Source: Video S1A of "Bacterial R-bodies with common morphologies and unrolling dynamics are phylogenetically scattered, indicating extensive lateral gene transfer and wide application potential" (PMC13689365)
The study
R-bodies are large protein assemblies made inside some gram-negative bacteria, each a ribbon rolled up in a spiral. The authors isolate R-bodies from several species, compare their form by electron microscopy and their genes, and film how isolated R-bodies respond to chemical triggers.

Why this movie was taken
It is part of the light microscopy series on chemical triggers. The R-bodies come from Caedimonas varicaedens, a bacterium living in the macronucleus of Paramecium caudatum; no living cells are meant to be filmed. The sample lies between two cover slips and the trigger is acid (1 M HCl, added in a volume equal to the sample). Single-panel phase contrast, 40x oil objective, no fluorescent marker. Recordings were made at 60 or 120 frames per second; which rate applies here, and whether playback is slowed, is not stated. No clock is printed. Scale bar 10 µm. The paper does not identify each dark object in the field.

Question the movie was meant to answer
Does the shape or length of an isolated R-body change after acid is added, and if so, how and how fast?

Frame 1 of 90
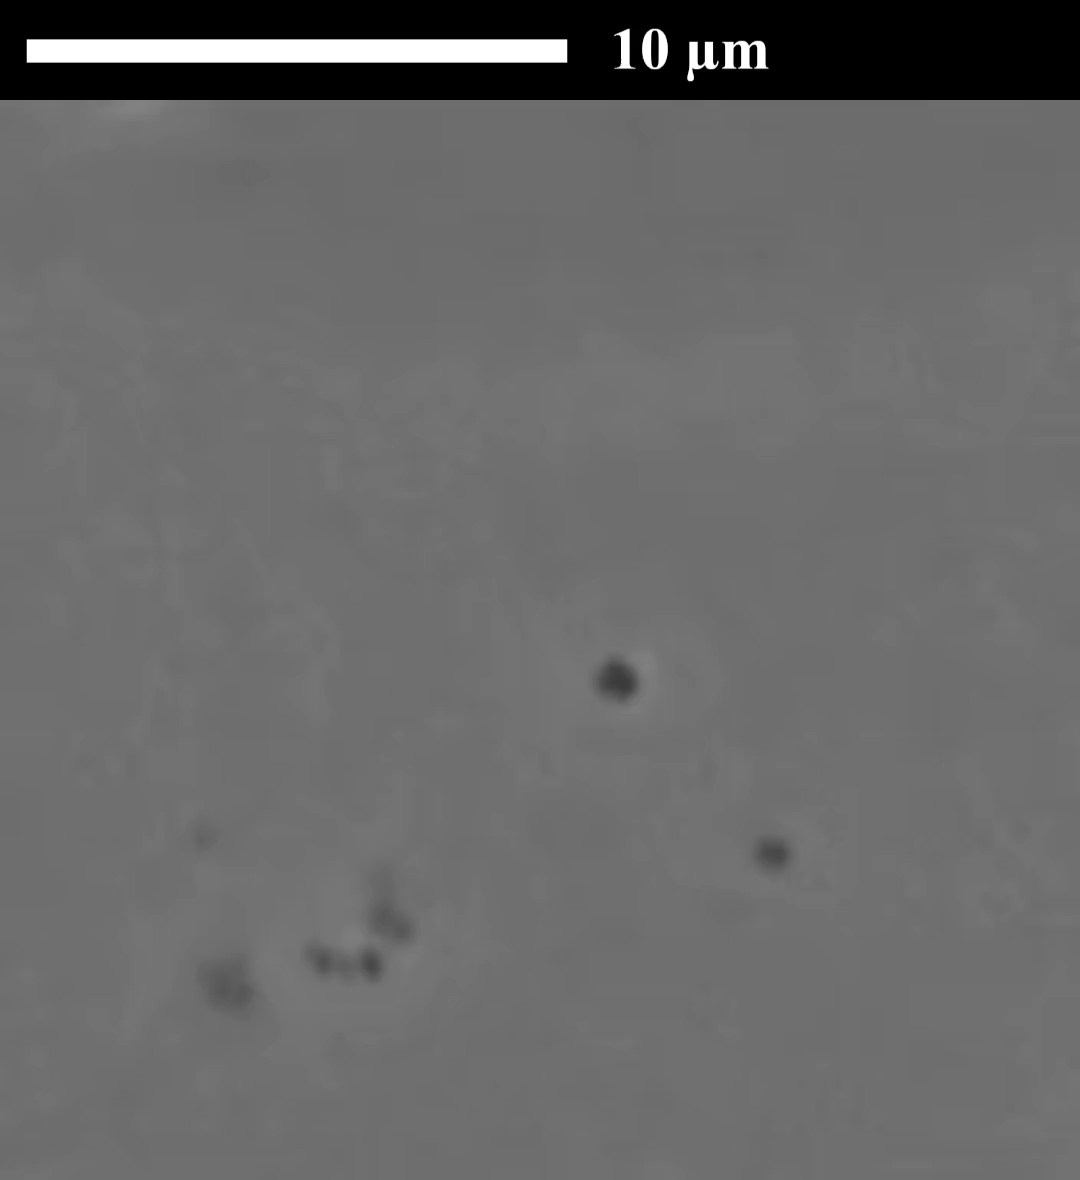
An R-body is a protein ribbon built from small Reb proteins and wound into a hollow coil inside a bacterium, here a macronuclear symbiont of Paramecium. In the best-studied relative, Caedibacter taeniospiralis, a sensitive Paramecium eats released symbionts and the R-body unrolls in the acidifying food vacuole. The long, stiff tube is thought to breach bacterial and vacuolar membranes and let toxin out. That unrolling needs no ATP: protonation favours another ribbon conformation, so strain stored in the protein drives the motion. Other R-body types differ in whether they respond to acid, unroll from the inside or outside of the coil, and can roll back up. This preparation tests the isolated C. varicaedens assembly by adding HCl without a host or intact cell.

The central particle is probably a rolled R-body: it is compact, roughly 0.8 µm across, dense in phase contrast and without a projecting ribbon or tube. The single particle nearby could be another, slightly out of focus, whereas the small clustered grains may be R-bodies, fragments or bacterial debris. No extended form is evident. One frame cannot show whether acid has already reached the particle, so the coil is either not yet triggered or has not yet responded.

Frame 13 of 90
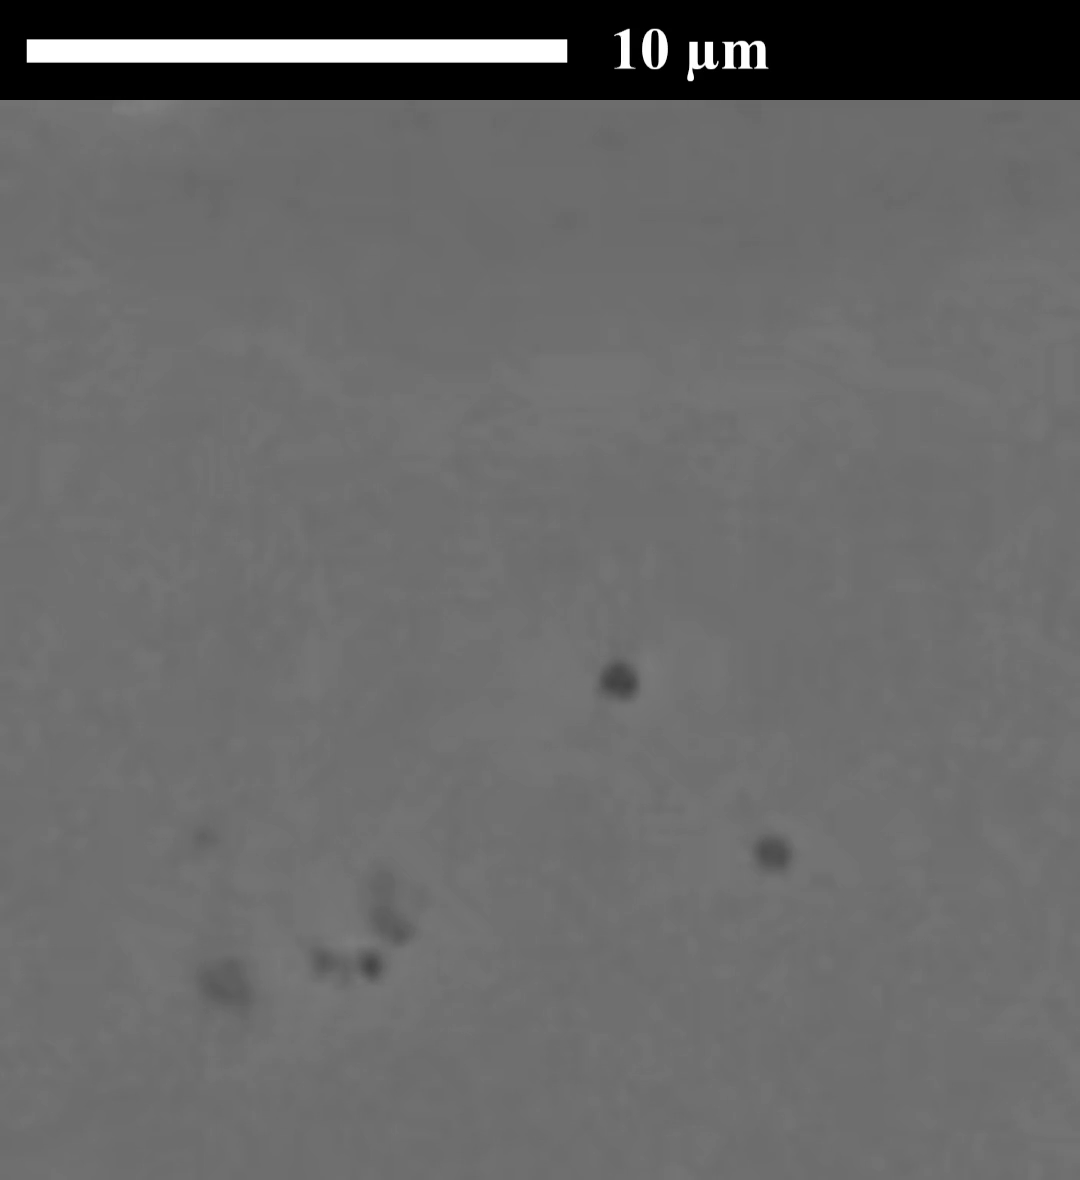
The presumed R-body stays rolled through nearly all of this interval, so its ribbon has not yet made a clear switch to an extended form. It keeps its compact outline and its place, and the neighbouring particle also holds its shape. If playback is unslowed and every recorded frame was kept, the interval covers only about 0.1 to 0.2 s, and longer if frames were dropped, as the half-integer rhythm of the picture refresh suggests. Either way it is too short to call the coil unresponsive. Acid may still be diffusing in, or too few Reb subunits may have been protonated to release the coil.

Only in the current frame does the central particle look paler, with its bright rim largely gone. Its width is unchanged, and the neighbouring particle and the clustered grains change in the same frame, so this is better read as a compression effect than as the first loosening of turns. No ribbon or tube is resolved, so unrolling has not visibly begun.

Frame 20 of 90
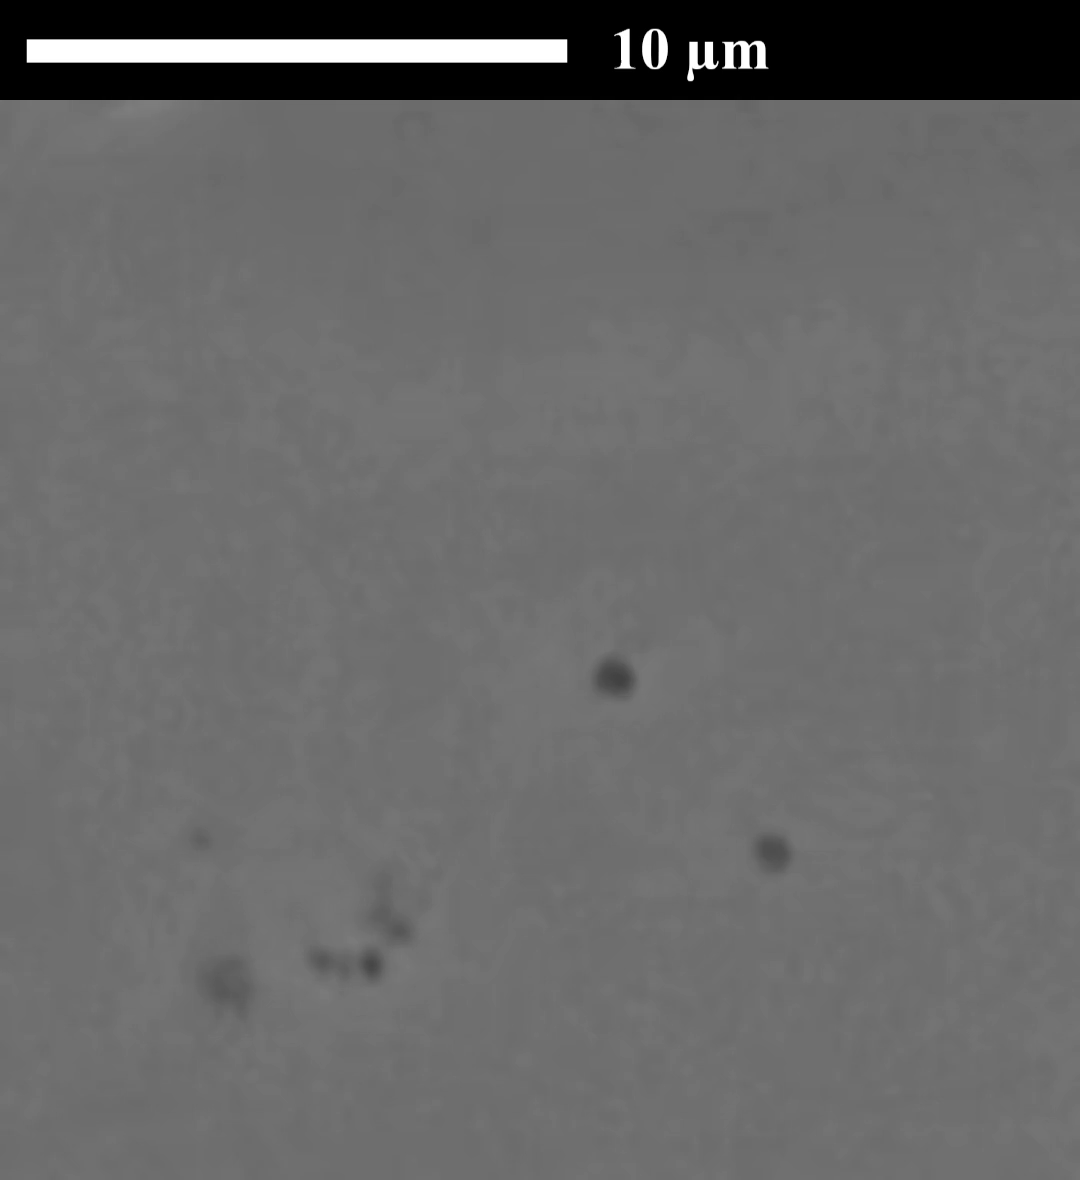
The presumed R-body is still rolled: its ribbon stays packed in one dense particle about 0.8 µm across, and no tube or free end projects. The paling and faint shade noted last time did not develop into an extension, so they were probably a focus or compression effect rather than the coil loosening.

The coil shifts by only about 0.1 µm, while the neighbouring particle stays in place. At unslowed playback this interval lasts roughly 0.06 to 0.12 s, and a freely suspended particle of this size would typically diffuse a few tenths of a micrometre in that time. Both particles may therefore be held loosely or firmly by the glass, although slowed playback would weaken that inference. The small shift needs no ribbon movement to explain it.

The intact coil still cannot tell us whether acid has yet to arrive, has protonated too few Reb subunits, or does not trigger this R-body type.

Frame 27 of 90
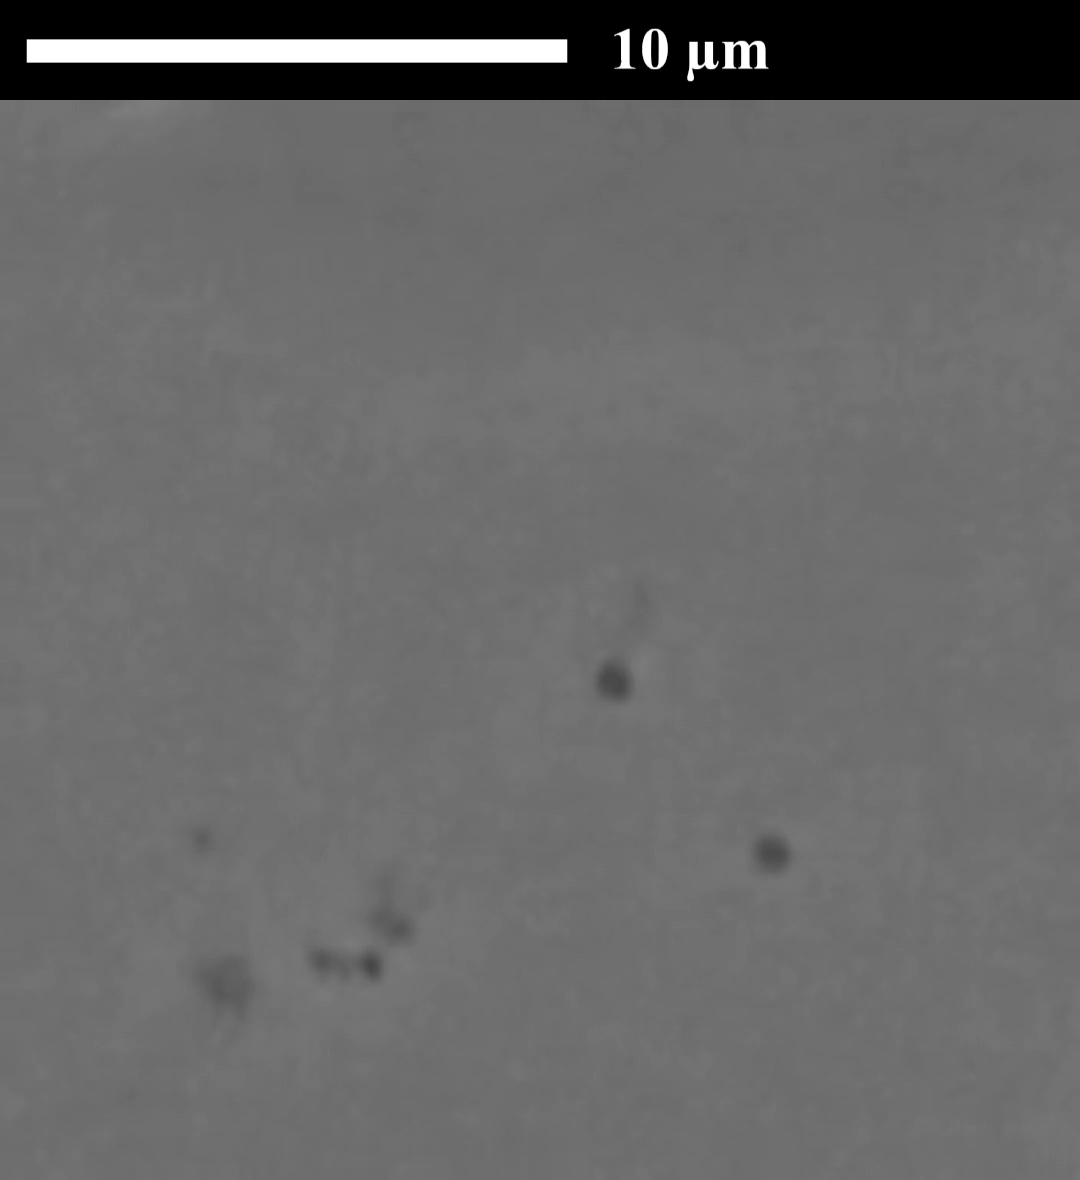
The presumed R-body is probably beginning to unroll, with part of its ribbon leaving the coil as a thin extension. A faint streak now points away from the particle on one side, its far end about 2 µm from the coil's centre. It appeared within about two frames, roughly three frames before the current one, then stayed without clear further growth; the rise took 15 to 35 ms if each frame is one recorded frame. The dense core keeps its width but has paled somewhat, as it might if protein is leaving it, although compression could contribute. The neighbouring particle did not change, which argues against a focus shift. No such streak stood out beside the coil before, so the onset was abrupt.

Acid has probably protonated enough Reb subunits to release stored strain, and a pause could mean the remaining turns are still held. The ribbon's connection to the core is barely resolved, so drifting debris remains possible, and inner-turn and outer-turn release cannot be distinguished. The neighbour may be untriggered, unresponsive or not an R-body.

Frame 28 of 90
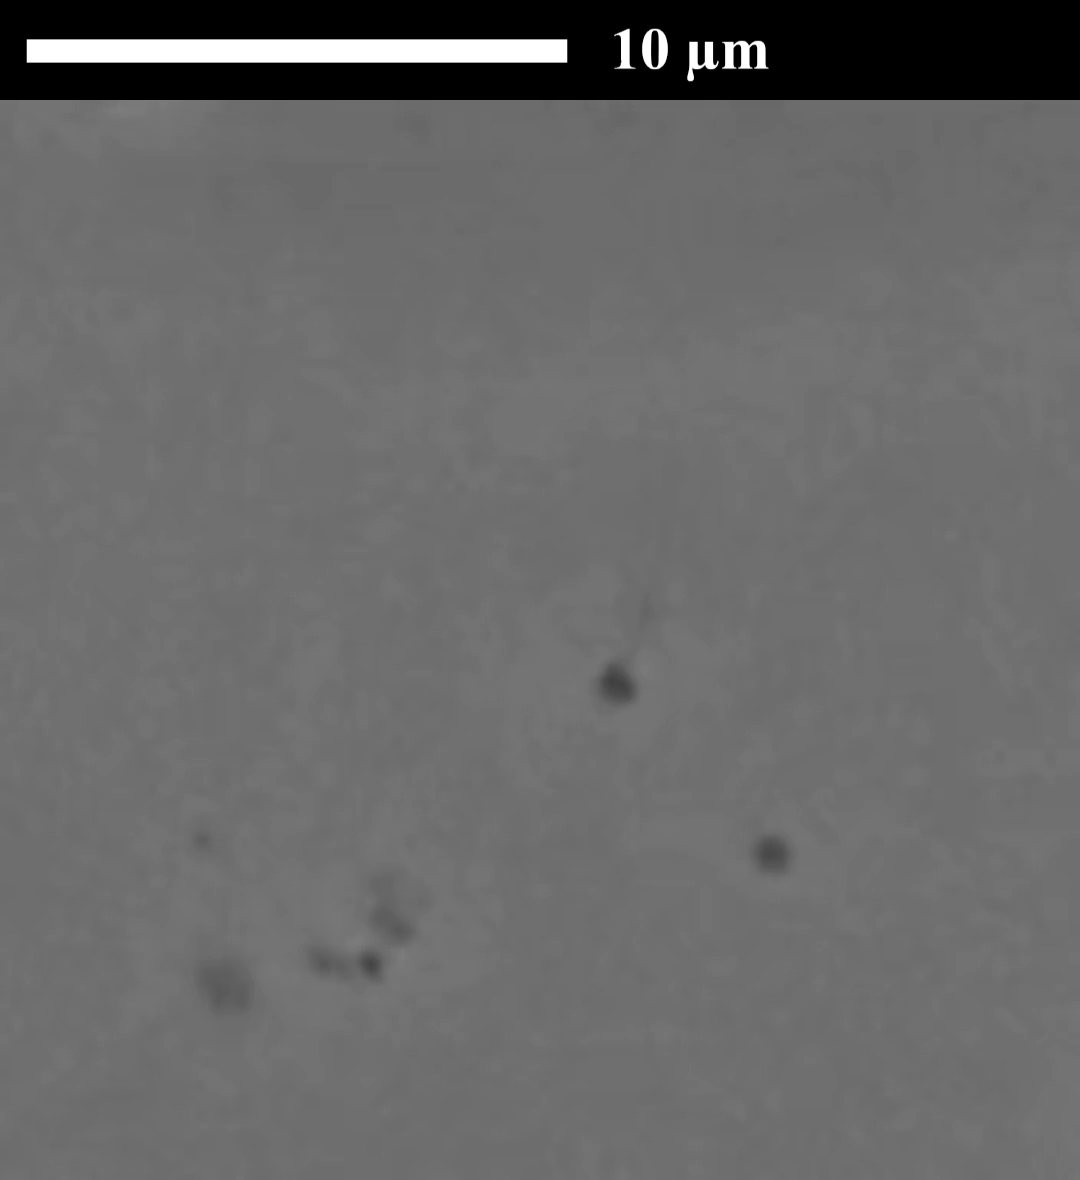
The presumed R-body seems to be held partly unrolled, with no measurable lengthening in this single-frame step (about 8 to 17 ms if playback is unslowed). The faint extension still ends about 2 µm from the coil's centre. The dense core has become more wedge-shaped, tapering on the side facing the extension, as it might if ribbon turns were being drawn out there or the coil were tilting. Core and extension both shift slightly in roughly the same direction, which weakly favours one connected structure over passing debris, although the join is still not clearly resolved.

Most of the protein probably remains wound in the core, which is still dense. The remaining turns may be waiting for more Reb subunits to be protonated, or friction with the glass may be resisting the stored strain. The neighbouring particle remains compact, so nothing here shows that it has been triggered. The change in the core is small enough that one frame cannot establish renewed unrolling.

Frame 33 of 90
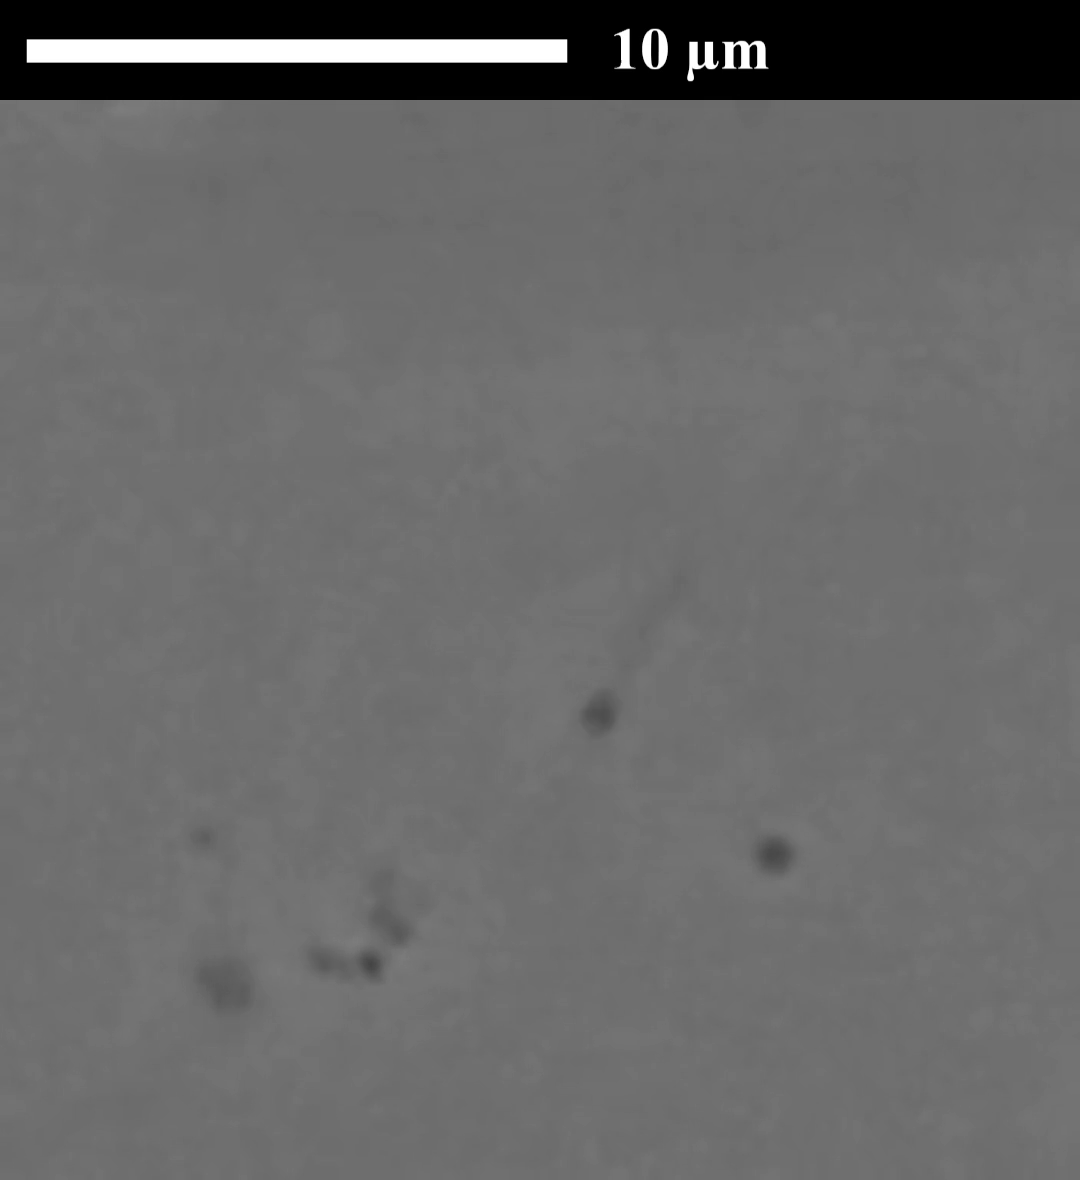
The presumed R-body first creeps longer, then resumes unrolling in a sudden step. Over four frames the extension swings by about 10° and its span rises slowly from about 2.1 to 2.4 µm, then to about 2.7 µm, while the core stays almost still. In the current frame the dense core recoils about 0.6 µm and the span reaches about 3.2 µm, with the far end of the faint extension moving much less. Because the core moves directly away from the extension, and much farther than diffusion would usually carry it in one frame (about 8 to 17 ms if each frame is one recorded frame), newly released ribbon is probably pushing the two ends apart.

The core is now slightly smaller and about a fifth paler, as expected if its protein is feeding the extension, although tilt or defocus could add to this. This makes passing debris unlikely and weakens my idea that glass holds the core firmly; the far end may be the more restrained part. Creep followed by a jump suggests that strain overcame a local hold on the turns, probably as more Reb subunits became protonated. The neighbouring particle remains compact, so bulk flow is unlikely. Inner-turn and outer-turn release still cannot be distinguished.

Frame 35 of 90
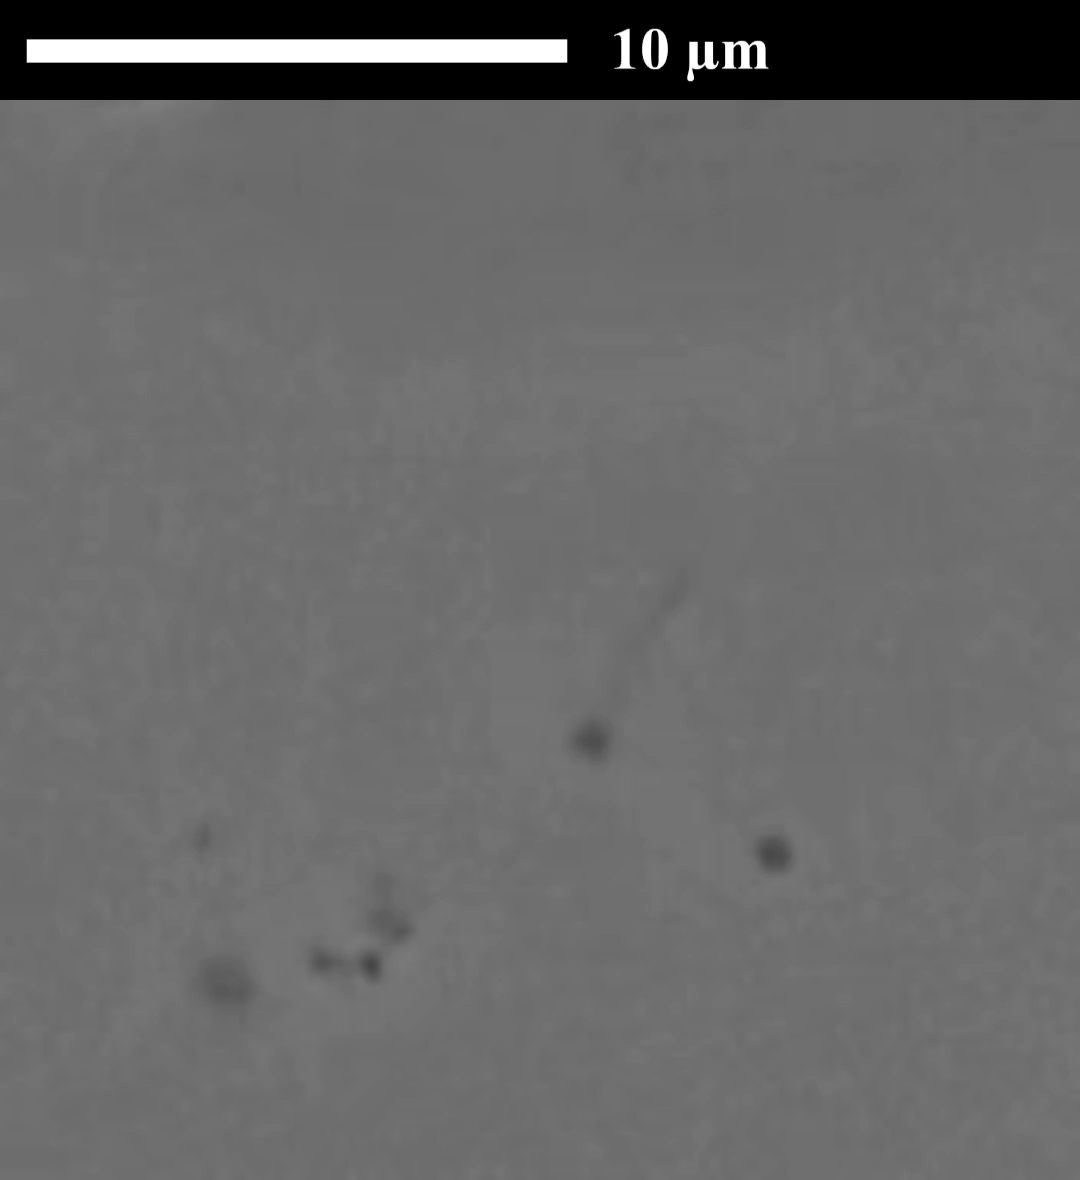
The R-body lengthens a little further and then slows: its core is pushed about another 0.4 µm away from the far end of the extension in one frame, but less than 0.1 µm in the next. The span from core centre to tip is now about 3.5 µm. Because the tip stays almost in place while the core keeps retreating along the same line, this continues the stroke seen last time, with newly released ribbon pushing the ends apart. The extension can now be followed nearly to the core, which strengthens the case for one connected structure.

At unslowed playback the faster step is roughly 25 to 50 µm/s, so the slowdown may mean that drag, or turns not yet switched by protonation, now oppose the strain. The extension also looks slightly bent, perhaps from that load. The core is still dense and no smaller, only blurrier, so its earlier apparent shrinkage may have been tilt or focus; much ribbon probably remains wound. The neighbouring particle stays compact.

